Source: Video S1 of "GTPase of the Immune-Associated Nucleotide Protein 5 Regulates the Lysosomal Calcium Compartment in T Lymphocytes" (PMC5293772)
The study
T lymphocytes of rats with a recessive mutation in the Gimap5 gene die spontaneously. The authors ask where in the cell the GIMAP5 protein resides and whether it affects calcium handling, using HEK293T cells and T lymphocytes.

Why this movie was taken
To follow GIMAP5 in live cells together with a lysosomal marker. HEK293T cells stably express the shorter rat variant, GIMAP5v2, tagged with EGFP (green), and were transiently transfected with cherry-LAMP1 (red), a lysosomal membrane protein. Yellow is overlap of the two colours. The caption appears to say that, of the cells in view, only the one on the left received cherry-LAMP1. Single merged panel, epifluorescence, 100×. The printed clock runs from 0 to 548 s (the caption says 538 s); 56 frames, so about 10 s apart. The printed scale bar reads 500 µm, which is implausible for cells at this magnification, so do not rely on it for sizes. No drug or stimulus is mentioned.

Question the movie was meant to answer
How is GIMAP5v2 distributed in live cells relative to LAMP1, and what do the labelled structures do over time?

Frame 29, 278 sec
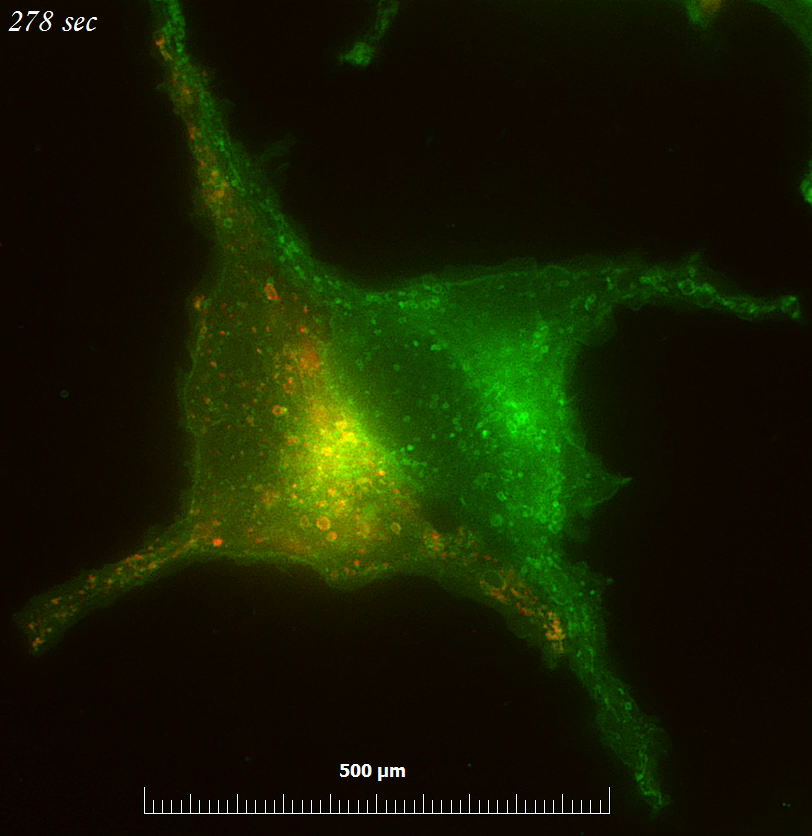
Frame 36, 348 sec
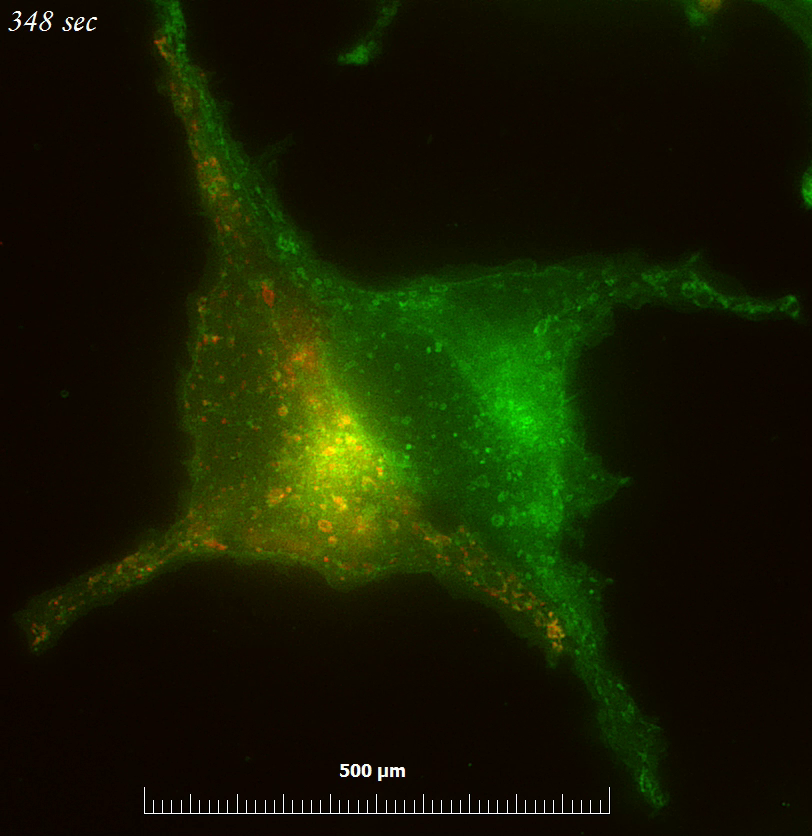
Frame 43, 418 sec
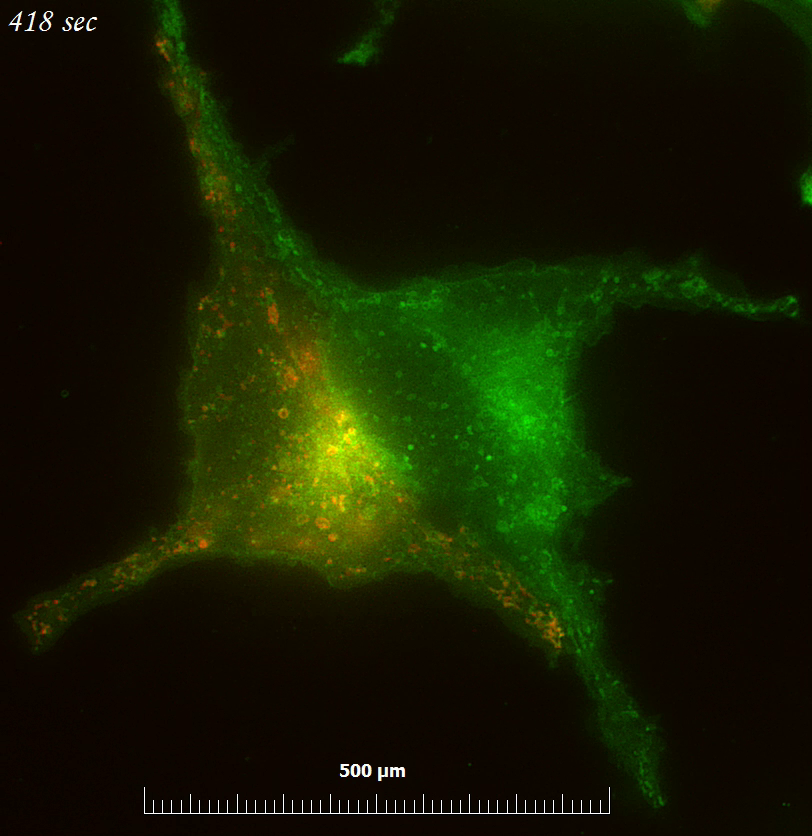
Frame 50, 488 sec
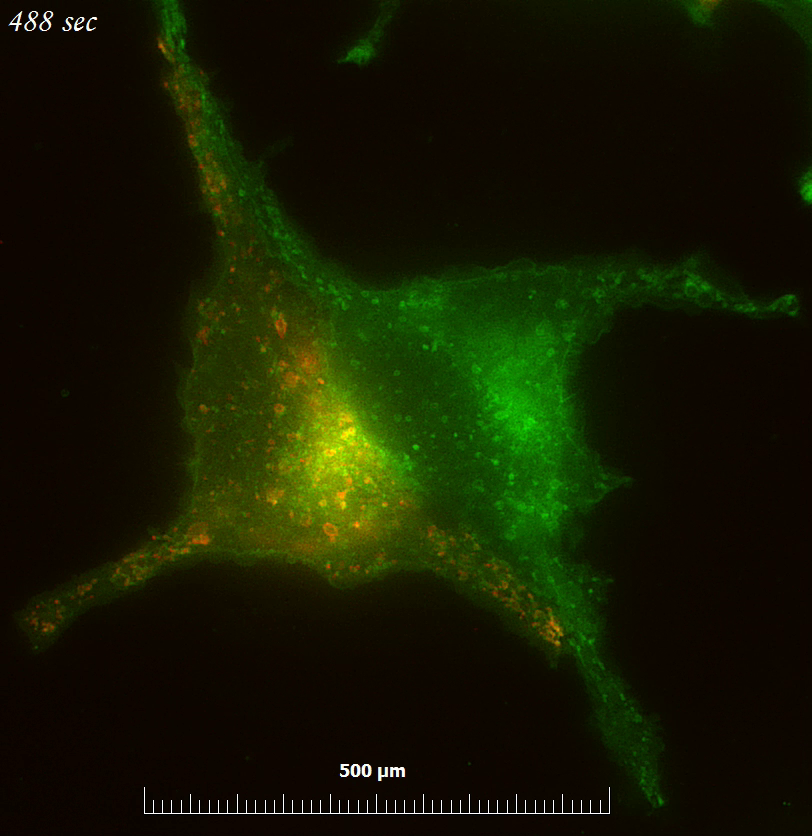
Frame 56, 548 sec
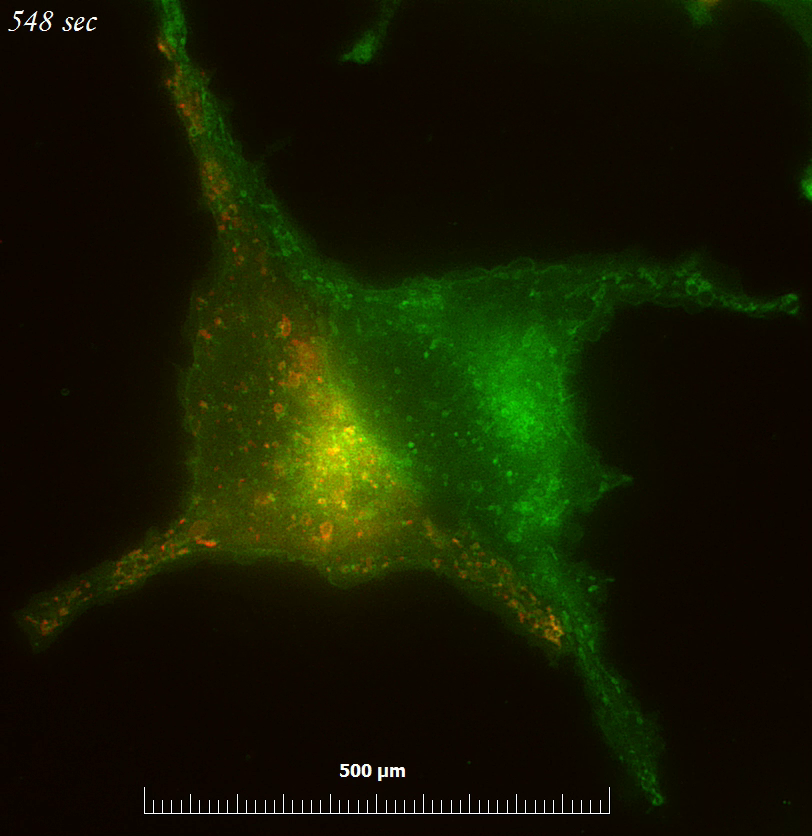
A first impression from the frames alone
A GIMAP5v2-rich vesicle stays at the cell-outward end of a lysosome, leading when it moves out and trailing when it returns. Seen: a small GIMAP5v2-rich, LAMP1-poor vesicle or cap lies at the outer end of the ring while it moves outward (frames 24-29) and again during its return (frames 45-56). The notes infer that GIMAP5v2 was exposed seconds before LAMP1. If so, the delay would shift GIMAP5v2 toward the inner, trailing end during outward motion, the opposite of what is seen, so the early pairing is not explained by the delay. On the return, the delay would mimic an outer cap, so that half is weaker. Inference: the partner may be a docked early or late endosome, or a GIMAP5v2-enriched membrane domain with a fixed orientation, for example at a tether or motor attachment. Whether it is one vesicle throughout is unknown.

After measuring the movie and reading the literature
GIMAP5 vesicle beside one travelling lysosome
In one cell, one lysosome has a GIMAP5-rich vesicle or cap at its outward end both early in its trip away from the cell centre and during its return, but the partner is not followed in between and only one of eleven other lysosomes making such trips shows the same, so ordinary passing contact is the likely reading.

In the left cell one LAMP1-rich lysosome travels toward the upper process and returns. The first reader saw a GIMAP5v2-rich partner at its outer end both ways. This is partly confirmed, for one lysosome in one movie. What could not be tested comes first: there is no endosome, tether or motor marker, exposures were not simultaneous, and the partner cannot be followed throughout.

Seen: at frames 25-26, with the lysosome nearly still, a hollow green ring lies against its upper end, with strong green and no red above background. At frames 24 and 27 the green overlaps the red.

The exposure delay is real. LAMP1 images match the next GIMAP5v2 image better than their own, so green precedes red by roughly 6 s. Across 3,604 detections green trails motion by half a pixel, and this vanishes on re-pairing. The cap does not vanish. Re-paired, the green centroid lies outward in 7/7 frames at 24-30 (3.6 px) and 9/10 at 45-54 (2.5 px). Same-frame values early are weaker (1.0 px) and reverse at frames 24 and 28, the latter during the 23 px jump, as delay predicts. On the slow return delay allows about 2 px, while green peaks about 10 px out.

Controls limit this. Early, the offset beats all 26 time-shifted controls, but 11% of displaced green patches score as high; late, the fractions are 8% and 3%. Green vesicles are crowded, so chance neighbours remain possible. By eye the partner is missing at frames 33-35 and 40-41, and small LAMP1 dots share that end late on.

Fixed orientation is not general. Only 1 of 11 other out-and-back tracks has an outward offset in both phases; 10 have neither side consistently. Of 29 tracks with sustained green offset, 16 face outward and 13 inward. A nearly still lysosome bears a green-rich bud on its inward side at frames 18-32, with a separate green spot there at frame 34.

The likeliest explanation, inferred, is an endosome carrying GIMAP5v2 in contact with the lysosome, possibly replaced by another later. A bud or domain of the lysosome, and chance, are the alternatives. The source paper places GIMAP5v2 on Rab4, 5, 7, 9 and 11 compartments and says only some vesicles carry LAMP1; it shows no pairs. The nearest opened paper, PMC5026700, films endosome-lysosome kissing and fusion; only GIMAP5v2 on one partner would be new. The other movies cannot test it. A practical by-product: colours of moving vesicles in Video S1 are seconds apart, so their overlap can be understated.

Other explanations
1. Chance neighbours or successive partners in a crowded cell: fits the displaced-patch null, the gap and the 10 of 11 other trips without the pattern; against, 26/26 time-shifted controls beaten early. About 0.25 for the record as a whole. 2. GIMAP5v2-rich domain, bud or tubule of the lysosome itself: fits LAMP1 in some caps and the bud on lysosome 2; against, the closed green ring without red at f25. About 0.1. 3. Fixed outward polarity at a motor or tether: mean outward offset -0.09 to -0.12 px in 3,604 detections; of 29 tracks with sustained offset >2 px, 16 outward, 13 inward; 1 of 11 other out-and-back tracks. About 0.03 as a rule. 4. Channel delay alone: excluded at f25-26 (still lysosome, green peak about 13-14 px away), unlikely at f45-54 (about 2 px expected at 0.3 px/s, peak 10-13 px away); it does explain reversals such as f28. About 0.02. 5. Misregistration: about 0.2 px, too small.

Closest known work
PMC5026700 (passages opened), nearest: live imaging of late endosomes kissing and fusing with lysosomes, lysosomes lying very close to endolysosomes, tubules budding off. Same kind of contact; no GIMAP5, no sidedness. PMC8186482 (passages opened): tethered late endocytic organelles, 'hourglass' profiles, untethering after kiss-and-run; electron microscopy, no GIMAP5. PMC5293772 (source, opened): GIMAP5v2 on lysosomes and endosomal compartments, moving; no pairs. PMC13141973 (passages opened): recounts that overexpressed GIMAPs bring lysosomes to a parasite vacuole; a lead only. PMC6890474 (abstract only): RNA granules riding on lysosomes. PMC4752818 (abstract only): dynein clustered in phagosome membrane domains. PMC3047789 could not be opened. Left as new: only that one partner in such a contact carries GIMAP5v2.

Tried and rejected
Delay only (re-pairing); misregistration and drift (5, 19); general outward polarity (19, 25, 35); one continuous vesicle (lost by eye at f33-35 and f40-41). The centroid measure reads +3.6 px on the visible cap, so it can detect one. Frame 55 position was corrected by eye. The automatic out-and-back tracker needs 8 frames and misses fast jumps, so 11 is an incomplete sample.

